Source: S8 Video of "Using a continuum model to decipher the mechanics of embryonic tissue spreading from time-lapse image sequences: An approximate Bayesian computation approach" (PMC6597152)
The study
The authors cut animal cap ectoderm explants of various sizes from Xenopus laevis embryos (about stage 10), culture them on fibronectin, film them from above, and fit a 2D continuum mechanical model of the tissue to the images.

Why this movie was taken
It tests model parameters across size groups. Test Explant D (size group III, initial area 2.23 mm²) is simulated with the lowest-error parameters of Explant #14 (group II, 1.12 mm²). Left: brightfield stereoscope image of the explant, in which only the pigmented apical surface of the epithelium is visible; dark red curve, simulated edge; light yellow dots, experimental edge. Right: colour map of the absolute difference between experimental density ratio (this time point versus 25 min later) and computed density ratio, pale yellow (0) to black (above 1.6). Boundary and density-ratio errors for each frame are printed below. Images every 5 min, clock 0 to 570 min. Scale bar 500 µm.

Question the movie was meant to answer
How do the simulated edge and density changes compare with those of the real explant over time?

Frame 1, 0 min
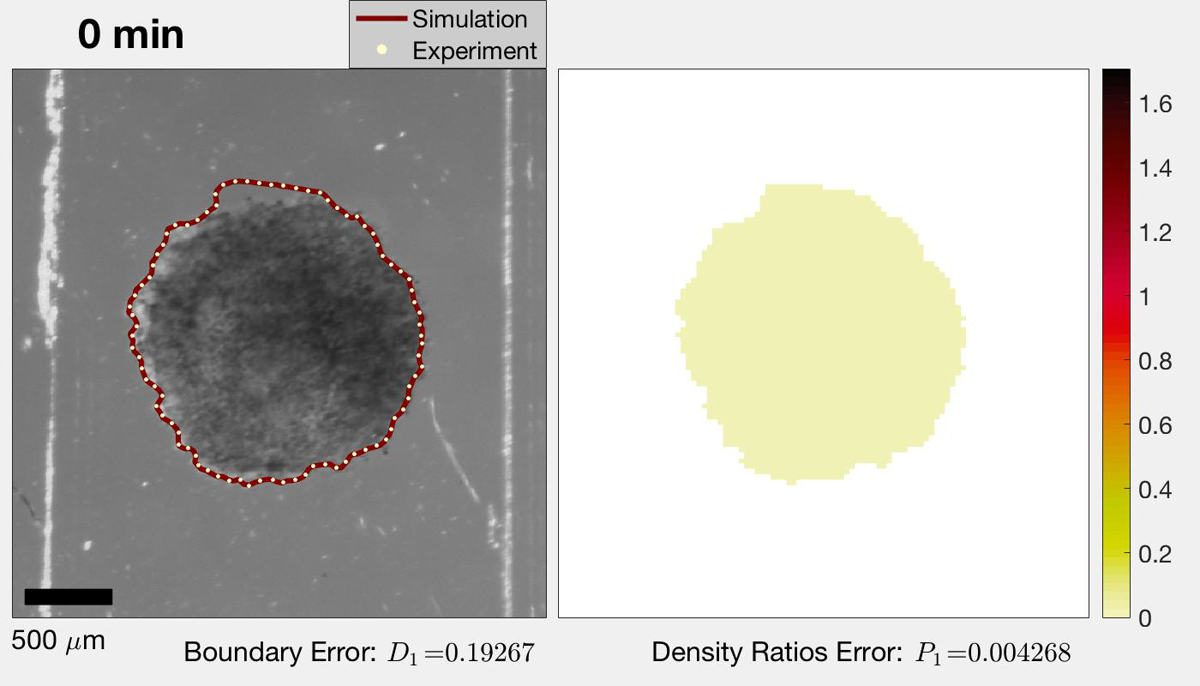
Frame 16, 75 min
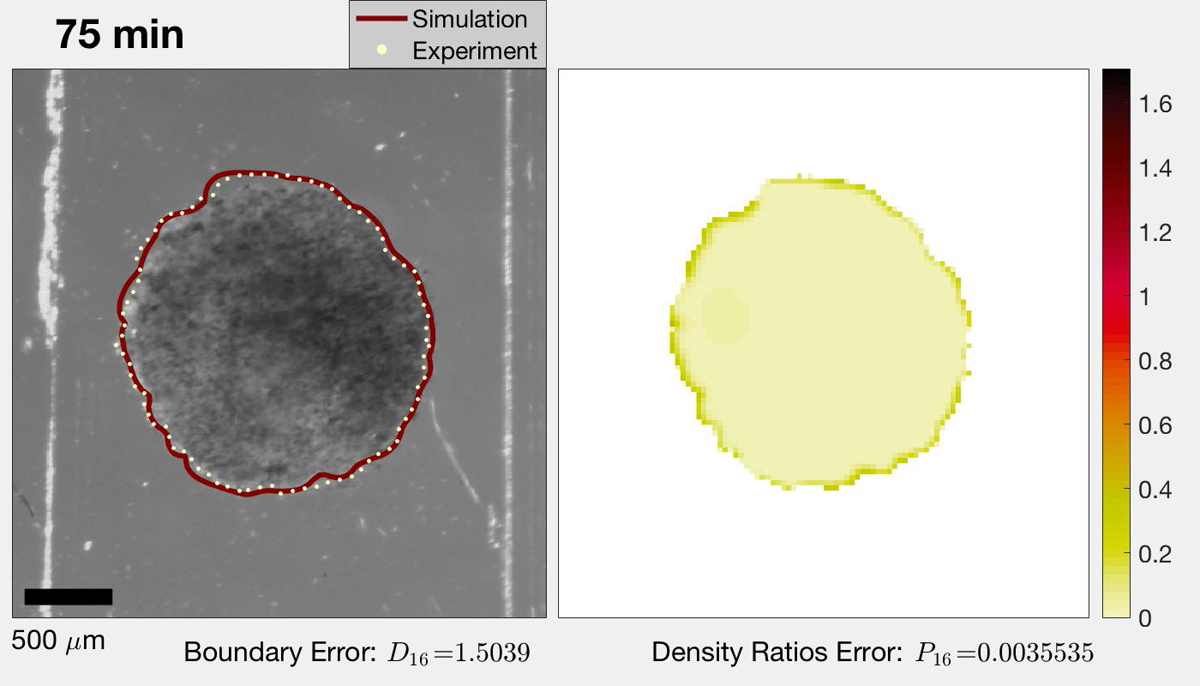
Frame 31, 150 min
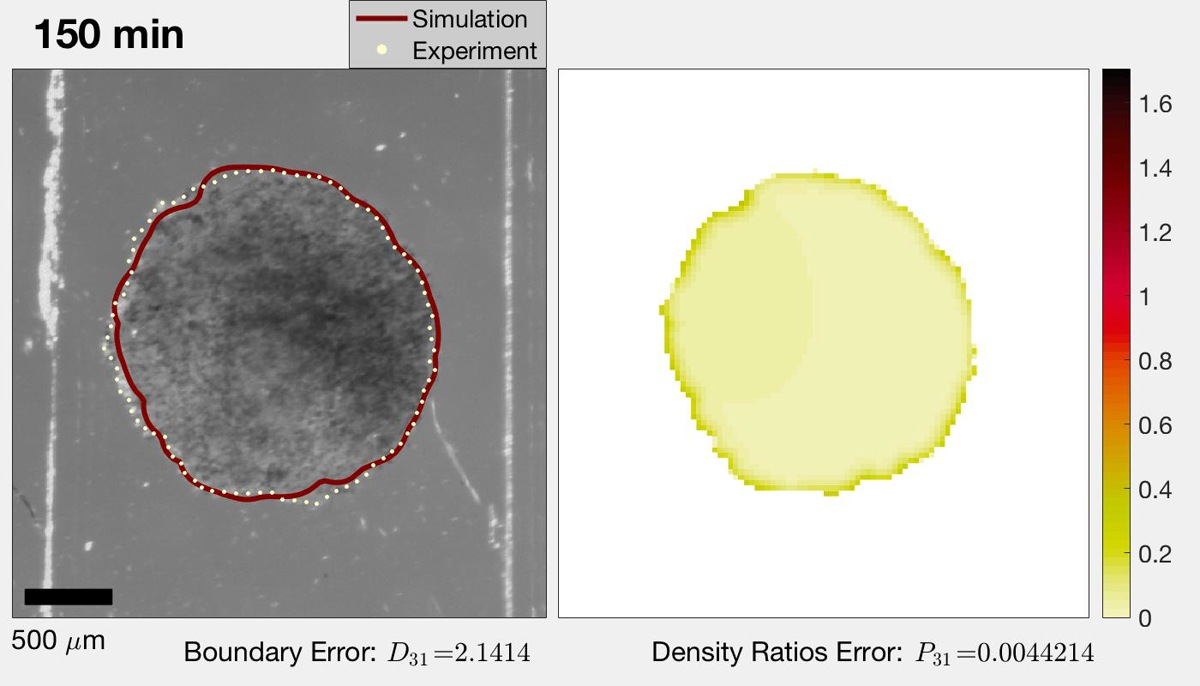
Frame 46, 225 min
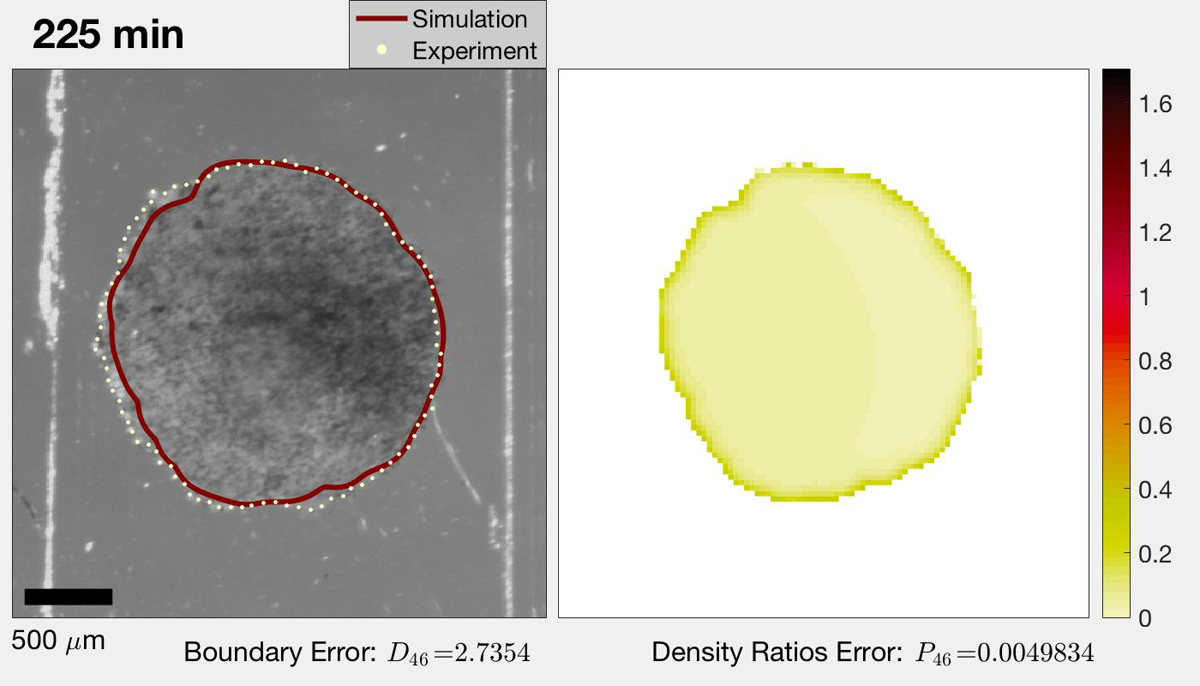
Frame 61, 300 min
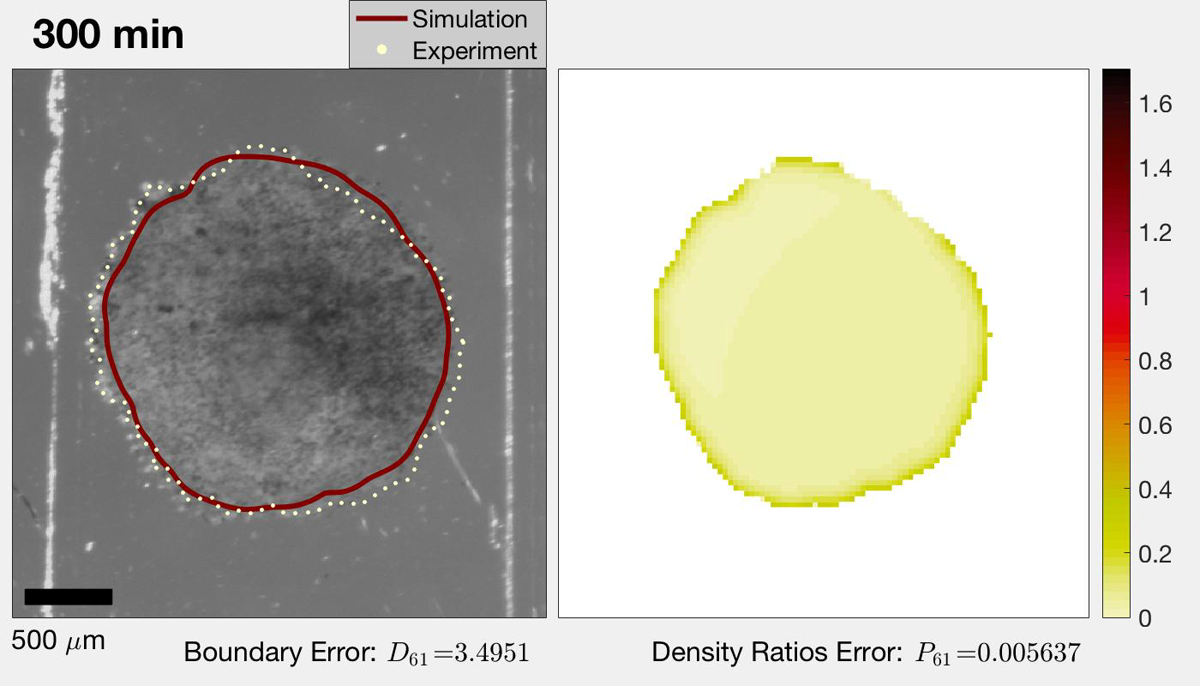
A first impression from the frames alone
The tissue behind the fastest edge stretches least. Seen (notes' texture measurements): by 225 min tissue behind the fast flank has stretched about 20%, against about 30 to 40% in the middle, although that flank has advanced most. Knowledge: edge traction against substrate drag usually makes strain largest near the pulling margin. Inference: this region may be stiffer, may slide outward as a block, or its edge may gain ground through exposed deep cells emerging beneath the superficial sheet, without stretching the pigmented layer.

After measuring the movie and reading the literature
A stray spot hides stretch behind fast edge
In one spreading frog-embryo explant, tissue behind all 7 of the 7 fastest edge sectors stretched at least as much as the middle over 225 minutes once three spots that do not move with the tissue were masked, so the reported low stretch there is mostly a tracking error, though one of these seven sectors reads low in the later part.

The claim was that tissue behind the fastest edge of a spreading frog ectoderm explant stretches least. Three results speak partly for it. One of seven fast sectors, upper left, stretches slightly less than the centre late on (1.08 against 1.13). Without masking, one other fast sector is low over the whole interval. And in Explant C the margin stretches less than the centre in 17 of 18 sectors, but equally behind slow and fast edges.

The main result goes the other way. I followed the pigment pattern from frame 1 to frame 46. The left edge does gain most ground, and dish drift is about a pixel. With non-moving spots masked, 7 of 7 fast sectors stretched at least as much as the centre, against 5 of 11 slow ones, and advance and stretch rose together (rho +0.74). Unmasked it was 6 of 7, and in later masked windows 6 of 7 against 2-3 of 11. The slow right margin stretched least. The tracker read planted low- and high-strain flanks correctly.

The low patch lies due left, where the late image no longer matches the first. There a bright spot stays nearly fixed and two dark spots drift slightly inward, while pigment beside them streams outward. Masking all three raised stretch from 1.37 to 1.48 in the outer band and from 1.28 to 1.37 further in, improved the match, and more than doubled outward motion at the edge. Four of four sham masks of the same size changed nothing. The bright spot alone accounted for the outer band; either dark spot alone did not.

That these spots bias tracking is shown for this explant. What they are is untested, and so is whether the first reader's 20% came from this patch. Stiffness, sliding and hidden deep cells were not measured; they need layer labels or force data. The masks were chosen after the problem was seen, and part of the left flank is still poorly matched over the full interval.

Of two other explants tracked, neither shows low stretch specific to the fast edge: Explant 17 shows the opposite in 7 of 7 fast sectors, Explant C no relation.

The paper maps strain for Explant 17 but shows only model error for this explant, and I found no comparison of edge speed with stretch. Its model already puts the lowest density at the pulled edge. What remains is a technical caution, not new biology.

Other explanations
A real low-stretch strip confined to the upper left (130 deg) after about 75-115 min (about 10%): for, J below centre in both later windows even when masked; against, weak correlation (0.37-0.41), a neighbouring unpigmented rim that cannot be tracked, and J 1.45 over the whole interval.
Whole left flank stiff or sliding as a block (about 4%): for, the low patch appears in all five unmasked settings; against, masking reverses it, and 6 of 7 fast sectors are at or above the centre in every masked window. Stiffness itself was not measured.
Deep cells emerging beneath a non-stretching sheet (about 4%): not testable in a top view without layer labels; against, the pigmented sheet behind the fast edge itself stretches 39-60%. A small contribution fits within the outline error of under 5 px, about 40 µm (Methods).
Drift or splice: rejected for frames 1-46. Tracker blind to low strain: rejected.

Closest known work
Nearest paper opened: PMC6597152 (source, opened and read): same explants and pigment-based strain, with a model whose density is lowest at the pulled edge; it does not compare fast and slow sectors. What is left as new is only a sector comparison in one explant and a warning about non-moving spots, which is a technical point.
PMC4865533 (Szabo et al. 2016, opened, passages only): deep cells do not invade the superficial layer and superficial cells flatten as tissue expands, so stretch of the pigmented sheet is expected; no sector strain map in the passages read.
Search abstracts only, not opened: PMC11360141 (Xenopus mesendoderm, leading-row traction pulls followers); PMC7591531 (MDCK front cells elongate and pull harder).

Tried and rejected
Five tracker settings gave the same unmasked map, so settings do not explain the patch. Starting at frame 16 or 24 without masks did not restore correlation on the left. Frame-to-frame correlation of about 0.94 was rejected as a quality measure because it stays high where the long-range check fails. My earlier statement that no movie shows low strain behind a fast edge was too wide: Explant C's margin is below its centre nearly all round. A general rule that stretch follows edge speed is also not claimed, since Explant C does not show it.

